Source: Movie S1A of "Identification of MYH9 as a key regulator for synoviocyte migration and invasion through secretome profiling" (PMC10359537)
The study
The authors catalogue proteins released by fibroblast-like synoviocytes from patients with rheumatoid arthritis (RA-FLSs). They then test what one of them, MYH9 (heavy chain of non-muscle myosin IIA), does in these cells, using siRNA knockdown and the myosin II inhibitor blebbistatin.

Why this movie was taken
It is a control in a real-time wound migration assay, for comparison with cells given MYH9 siRNA. Human RA-FLSs were transfected with control siRNA (10 nM in the movie legend) for 24 h, wounded with a pipette tip and treated with IL-1β (1 ng/mL). Single panel, greyscale; no fluorescent marker is described. The cell-free band running diagonally across the first frame is the wound. The printed clock runs from 0:00:00 to 16:40:00 over 101 frames, about 10 min apart. The printed scale bar is 1000 µm.

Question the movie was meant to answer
How do control-transfected RA-FLSs on either side of a wound behave over about 16 h with IL-1β, and how does the cell-free area change, if at all?

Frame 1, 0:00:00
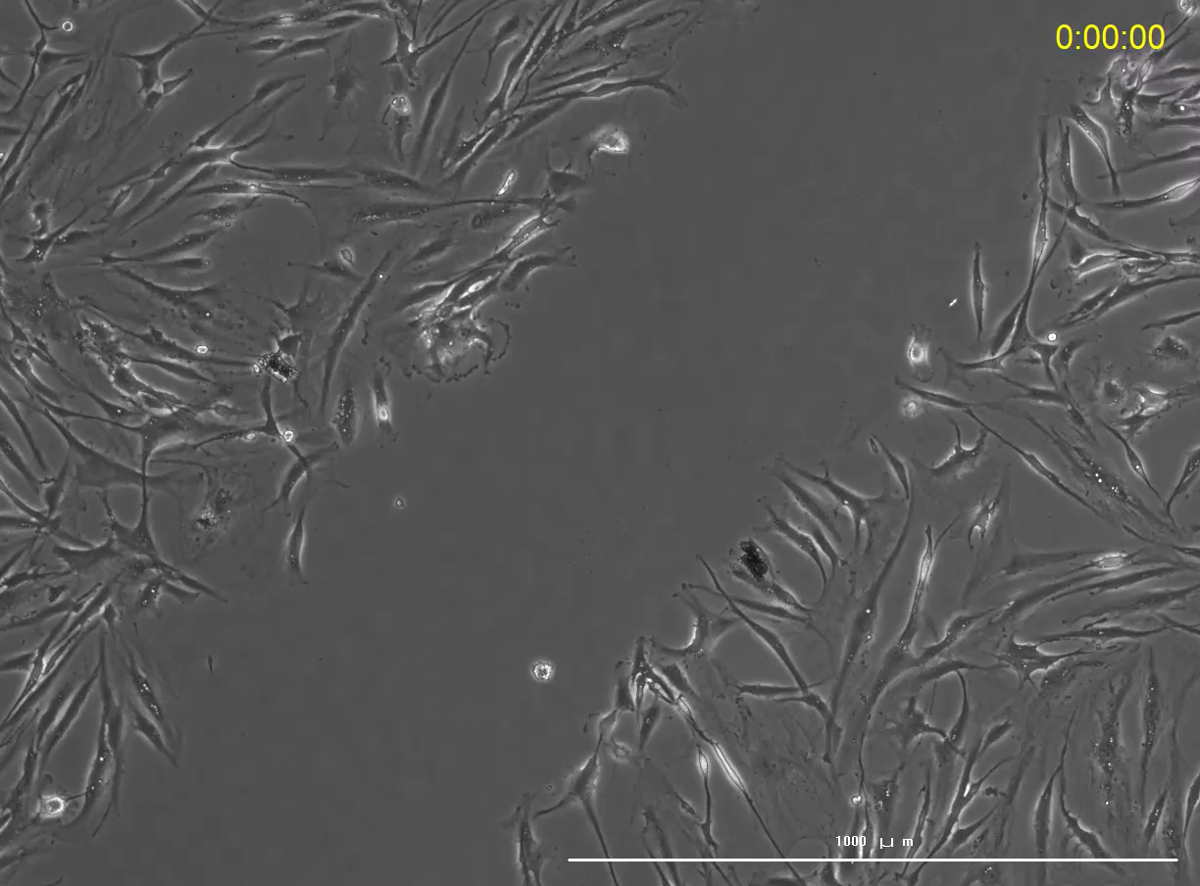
These are synovial fibroblasts from rheumatoid joints, cells that in disease invade cartilage and bone, so their motility matters. A fibroblast normally crawls by pushing out an actin-rich lamellipodium, anchoring it through integrin adhesions and pulling its body and tail forward. Non-muscle myosin IIA, whose heavy chain is MYH9, supplies much of that contraction and helps adhesions mature. Control siRNA should leave MYH9 in place, so this culture gives the baseline for the knockdown, with IL-1β supplying an inflammatory stimulus like that in the joint.

The culture is freshly wounded, and the cells have not visibly advanced: two populations face each other across a nearly empty gap roughly 500 µm wide. Behind each margin the fibroblasts are spindle-shaped or branched, many aligned with their neighbours, but bare substrate remains between them, so this is a loose mesenchymal layer rather than a sealed epithelial sheet. Along the lower margin, several cells already point processes toward the gap; one frame cannot tell whether this is early polarization or alignment that predates the scratch. A few rounded, phase-bright cells at or within the wound are probably damaged or detached by the tip, though rounding alone does not show that they are dead.

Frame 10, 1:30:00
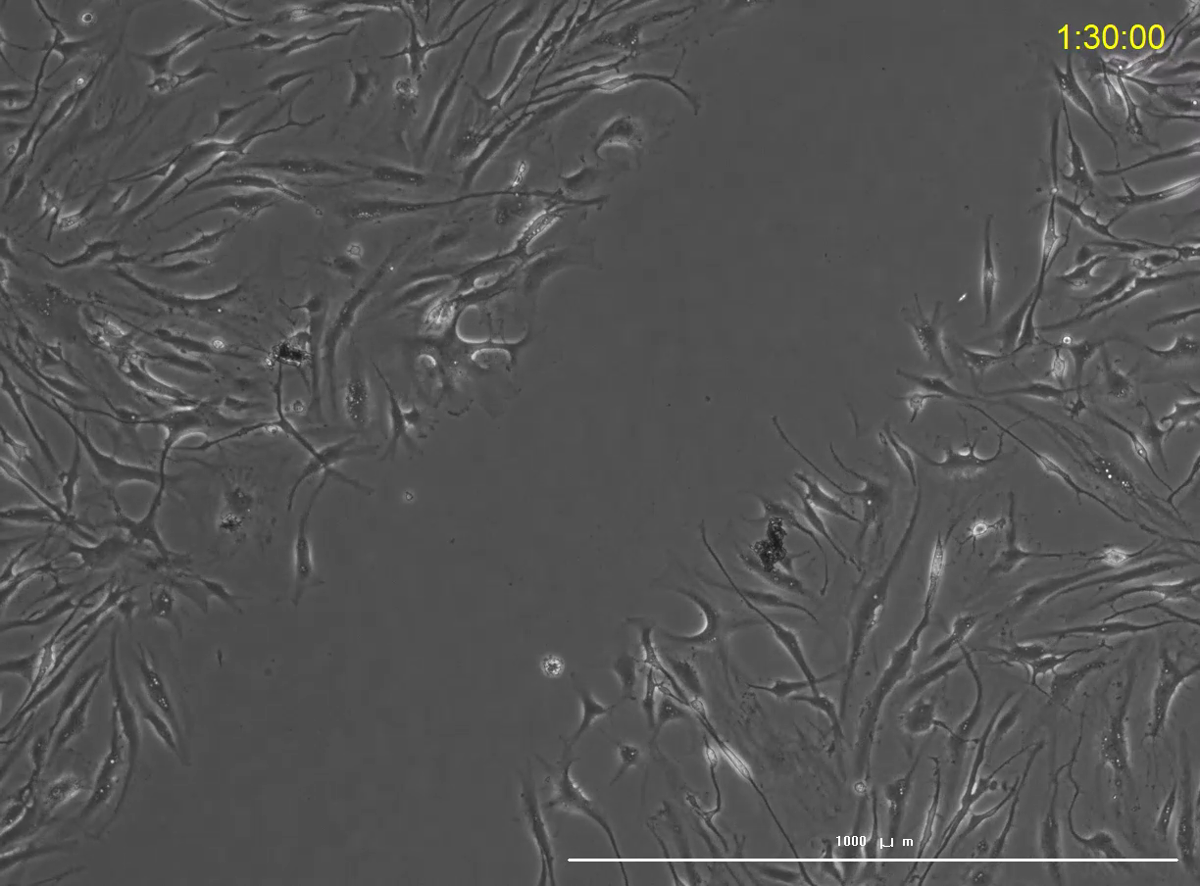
The fibroblasts are recovering from the scratch and beginning to probe the gap, mostly by changing shape rather than by moving their bodies. At both margins, some rounded or bunched cells flatten and send thin processes onto bare substrate, so these at least were alive and only partly detached; the earlier suggestion of damage need not mean lasting injury. The isolated round cell inside the gap has still not spread. Along the lower margin, slender processes lengthen by some tens of micrometres while most cell bodies lag, so the gap narrows only slightly.

Actin assembly and new integrin adhesions probably drive this spreading. Several margin cells hold smooth, concave edges between anchored arms, a shape expected when actomyosin tension pulls against adhesions, though this movie does not report myosin IIA directly. Behind the lower margin, one branched cell gradually retracts into a bright, spiky body; it could be detaching or rounding for mitosis, but no division is visible yet.

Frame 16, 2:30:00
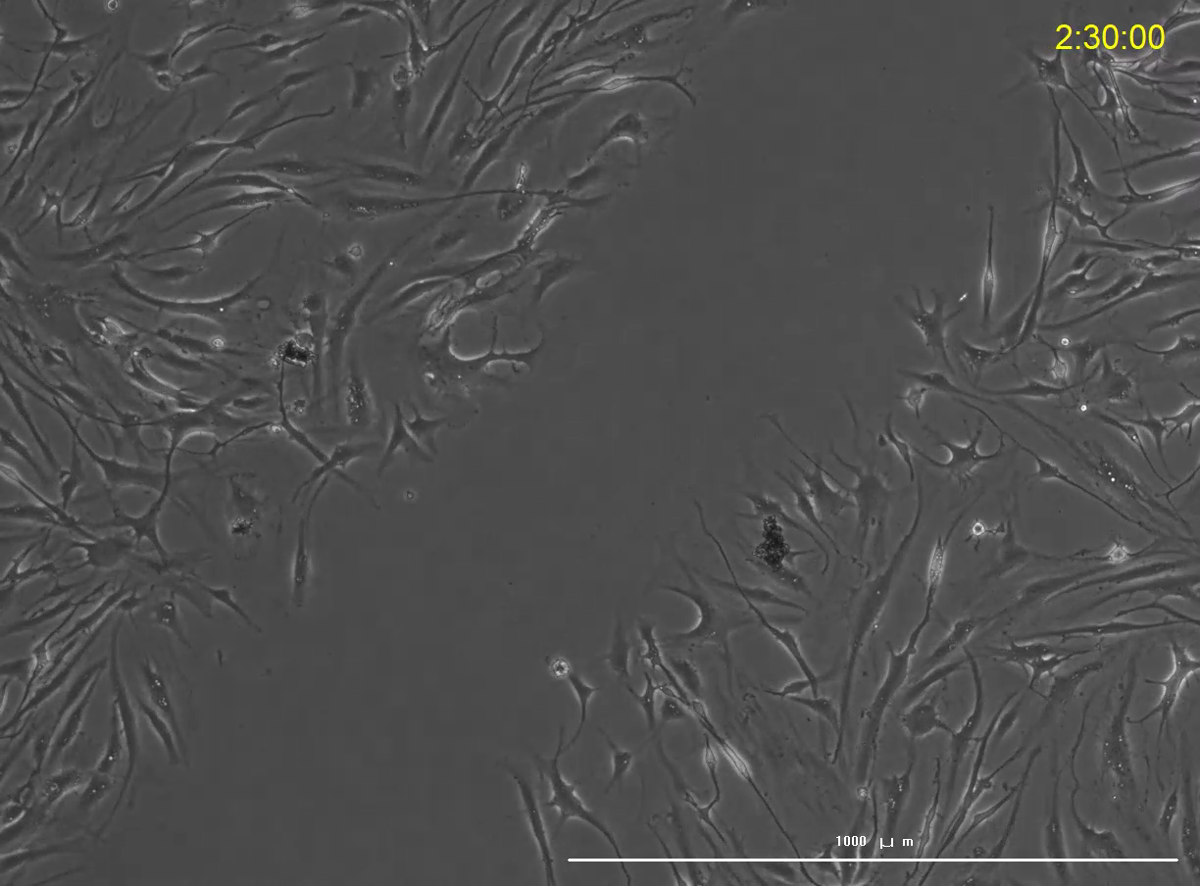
The margin fibroblasts are still gaining footholds rather than migrating as a front. Along the lower margin, cells beside the dark debris widen from thin spikes into flatter, fan-like fronts with several short arms, while their bodies move little. This probably marks a shift from exploratory protrusions to broader actin-driven lamellipodia on new adhesions. At the opposite margin, clustered cells also flatten and branch, and one holds a deep concave edge between its arms, consistent with continuing contractile tension. The gap narrows only slightly because the protrusions are not yet matched by body movement.

The round cell in the gap remains unspread, but a neighbour's process now reaches it; contact or debris-like adhesion would look the same here. Behind the margin, the retracting cell has lost most of its arms and become a compact, bright body without dividing, so mitosis, detachment and death all remain possible. Deeper in the layer, another spread cell draws in to a brighter, branched shape, so contraction is not confined to the wound edge.

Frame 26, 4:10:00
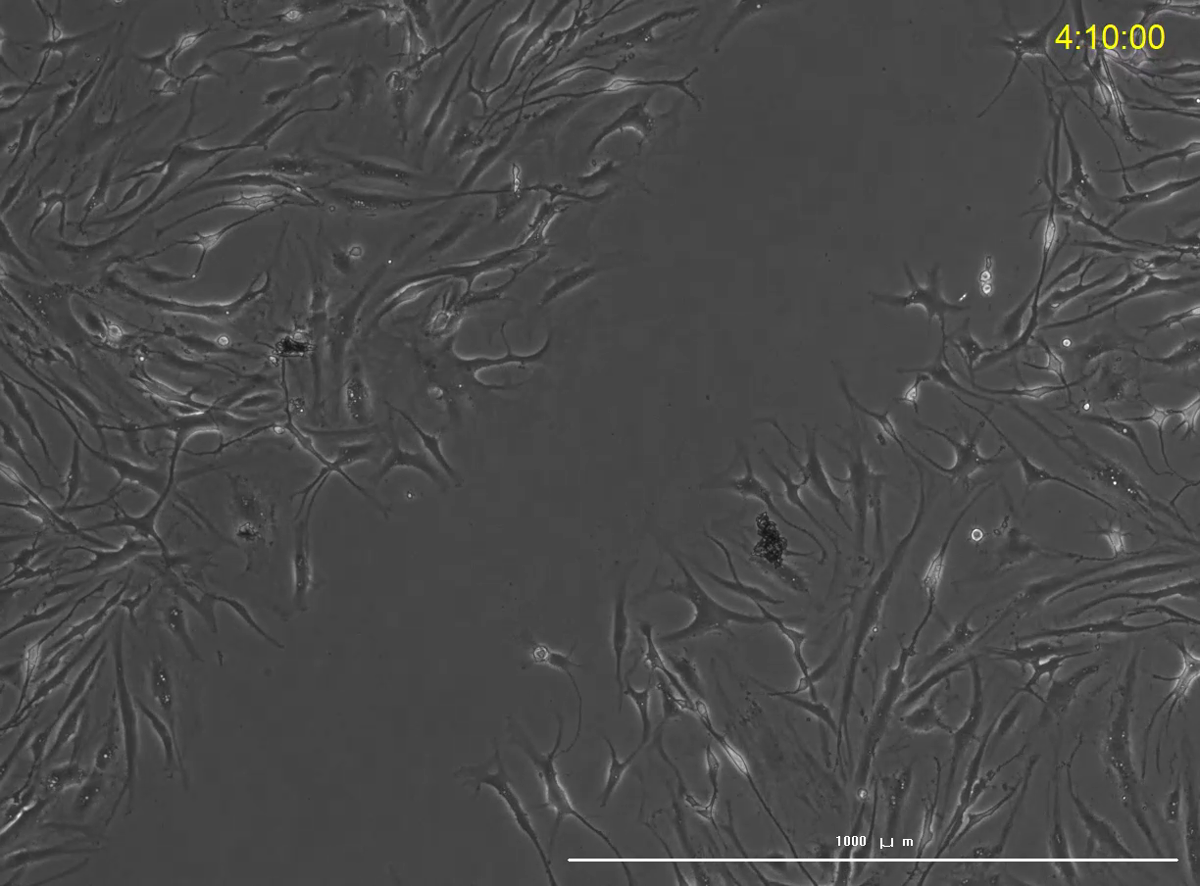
The fibroblasts are moving from spreading to individual crawling. The clearest case is the cell that had reached the round body in the gap: its own body advances about 50 µm, trails a long, thin tail and carries the round body along. That favours adherent cargo or debris over a fixed obstacle, though a loosely attached cell would behave the same way. Front protrusion followed by body movement with a tail still anchored is classic fibroblast migration; rear release probably needs actomyosin contraction. Other cells on this side fan out or lengthen arms into the gap, while the opposite margin mostly reshapes, so closure is uneven and only about a fifth of the open substrate has been covered.

Near the upper part of the crawling margin, a long spindle cell shortens, rounds up and becomes two small, bright bodies within about 50 minutes. This is probably division, but fragmentation in death remains possible until both bodies spread. Deeper in the layer, the cell that drew in most recently re-extends short arms, so its contraction was reversible. The cell that retracted first behaves differently: it has stayed a small, bright ring beside beaded remnants of its arm for about two hours without dividing, so mitosis is unlikely, and death or lasting loss of adhesion more likely.

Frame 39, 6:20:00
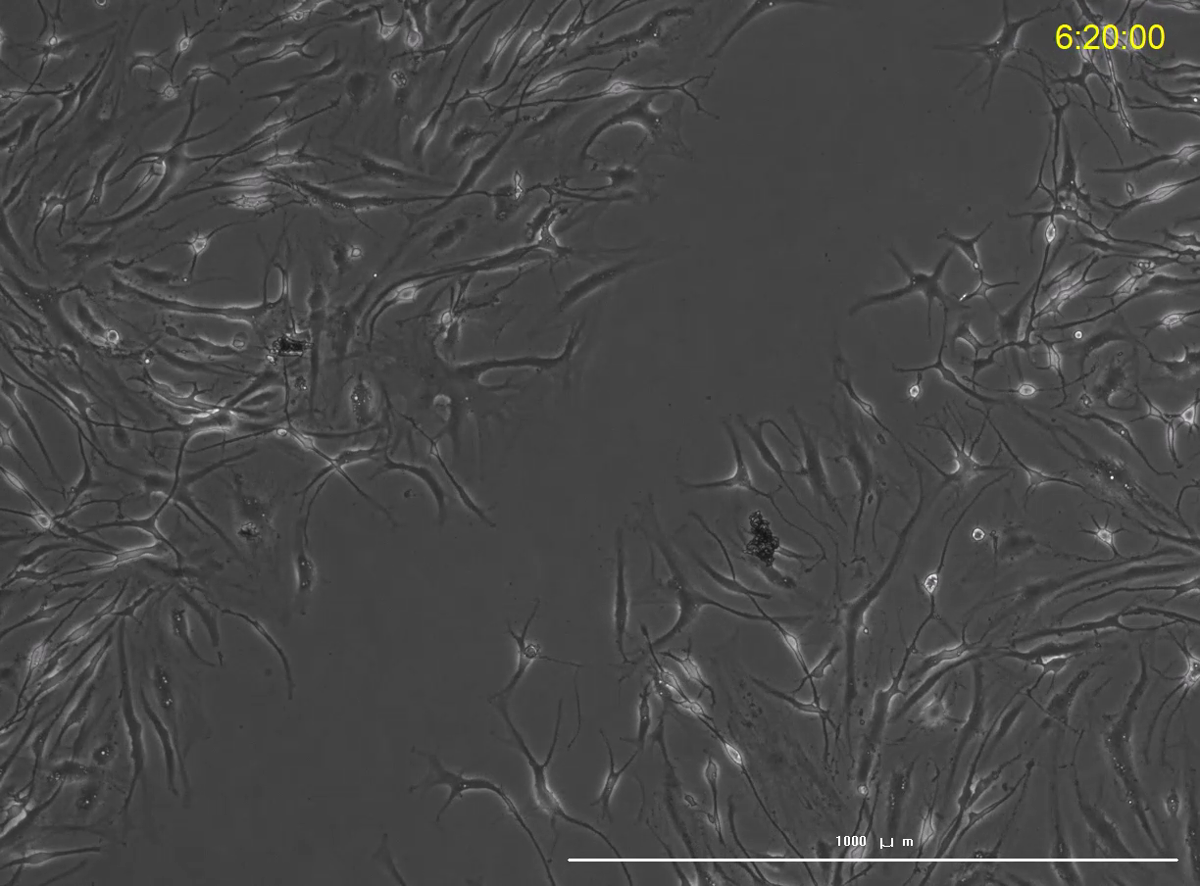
The fibroblasts on both margins are now pushing into the gap, still as individuals. Below the round-body cell, a branched cell shifts its body roughly 60 µm into the space, while its neighbour lengthens forked arms more than it moves. On the opposite margin, cells extend long processes and a thin, flat lamella, so that side is no longer only reshaping. About a third of the open substrate has now been covered, unevenly.

The cell carrying the round body slows, grows arms in opposing directions and leaves a strand of its former tail behind. It is probably choosing a new leading edge, with competing protrusions; the strand may be a retraction fibre left on old adhesions.

The two small bodies at the upper margin spread into separate, branched cells, which strongly supports division over fragmentation. A second cell, well behind this margin, rounds up and cleaves at 5:10 to 5:20, and one product is already stretching away, so division is not restricted to the wound edge. It adds cells, although crawling still accounts for most of the advance. Also behind this margin, one cell contracts to a compact body between thin arms and a spindle cell becomes short and bright; either could be preparing to divide, but neither has.

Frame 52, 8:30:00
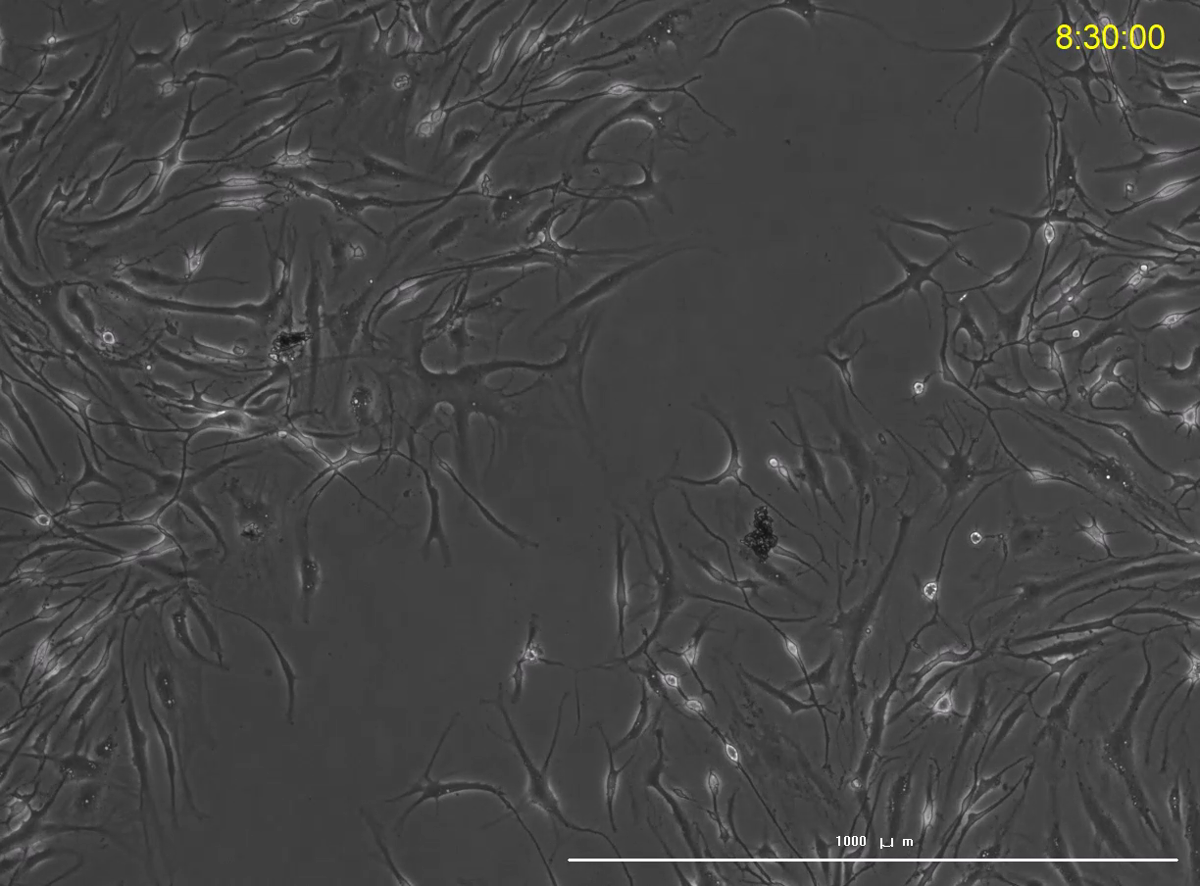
The fibroblasts now advance from both sides, and several divide within this interval, so the wound is filling by movement and new cells together. The cell carrying the round body draws in its arms, rounds by 7:20 and cleaves at 7:40; one daughter is spreading below while the other extends an arm upward, and the round body stays beside it, so that body was separate cargo rather than part of the dividing cell. Just below the debris, a spindle cell splits at 7:30 and both products have already spread. Just above it, a margin cell rounds up by 8:00 and is two small bodies by 8:20, too recent for spreading. The short, bright spindle cell noted earlier also splits, at 6:40, and flattens. A cell deep in the opposite layer cleaves at about 7:40, so both sides are proliferating. The compact cell between thin arms stays unchanged for over two hours, which makes mitosis unlikely there.

In the middle of the wound, leading processes come within roughly 150 µm of each other, while wide areas elsewhere stay empty; the open substrate is down to a little over half. Opposite the debris, a cell spreads a broad lamella with a long curved edge, and its neighbours lengthen processes by about 70 µm, probably through actin growth on new adhesions. Across the gap, a spindle cell moves its body about 50 µm, so it is truly crawling.

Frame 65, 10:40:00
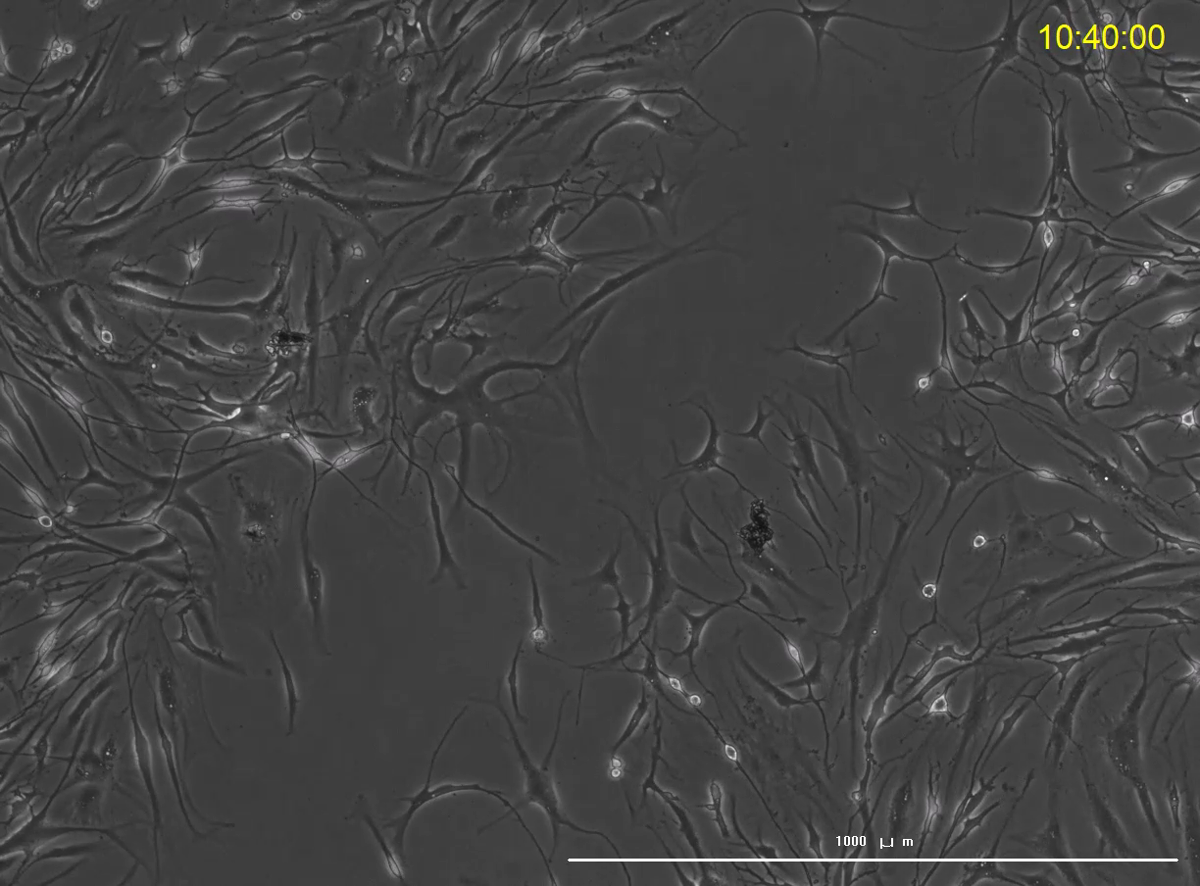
The fibroblasts are now closing the middle of the wound by both crawling and dividing. A spindle cell at the lower margin rounds up by 8:50, is two bodies by 9:10, and by 10:20 its daughters have spread into separate cells, one extending arms into the gap, so this is almost certainly division. The two small bodies above the debris also flatten and part, which supports division there. Further back, another spindle cell rounds and splits by 10:30, and a cell deep in the opposite layer is two bodies by 10:40; both are too recent to confirm.

Crawling continues. A cell from the opposite margin loses its long curved tail and becomes a free spindle in the gap, the rear release expected from contraction and adhesion turnover. The daughters of the round-body cell separate into two slim spindles: the lower one moves off with no cargo, and the upper one stretches into the gap with the round body at its rear, so division has turned one invading cell into two. Processes from the two sides now come within about 50 µm in mid-wound, while wide areas on either side remain open.

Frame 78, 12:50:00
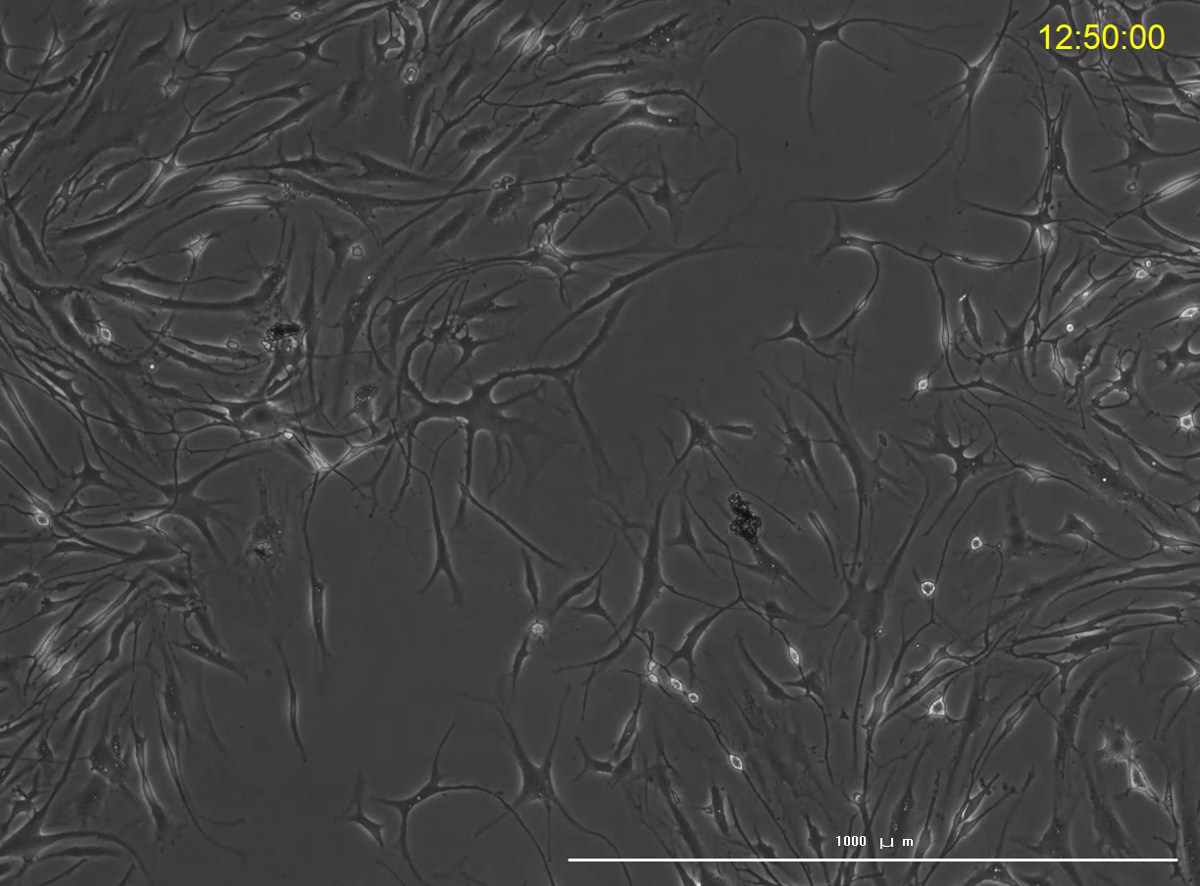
The fibroblasts keep filling the wound by individual crawling, and division continues among them. Deep behind the lower margin, a broad, flat cell narrows by 11:00, rounds at the end of a long tail by 11:20 and is two bodies by 12:10; by 12:50 one has a ruffled, spreading edge, so this is almost certainly division. A spindle cell deep in the opposite layer also rounds and cleaves by 12:10, and at the lower margin a star-shaped cell pulls in its arms from 12:20 and is two small bodies at 12:50, too recently to confirm. The pair that had split at 10:30 has spread, supporting division there. Divisions on both sides, at the edge and far from it, suggest growth conditions rather than a response confined to the wound edge.

Along the lower margin, a bright spindle cell moves its body about 60 µm into the gap, while cells higher along this side advance less and keep long tails. On the opposite margin, the large branched cell draws its broad lamella into thicker arms with concave edges, as actomyosin tension against adhesions would do, so it gains little ground. In mid-wound, leading processes almost meet, but about a third of the original open substrate remains on either side.

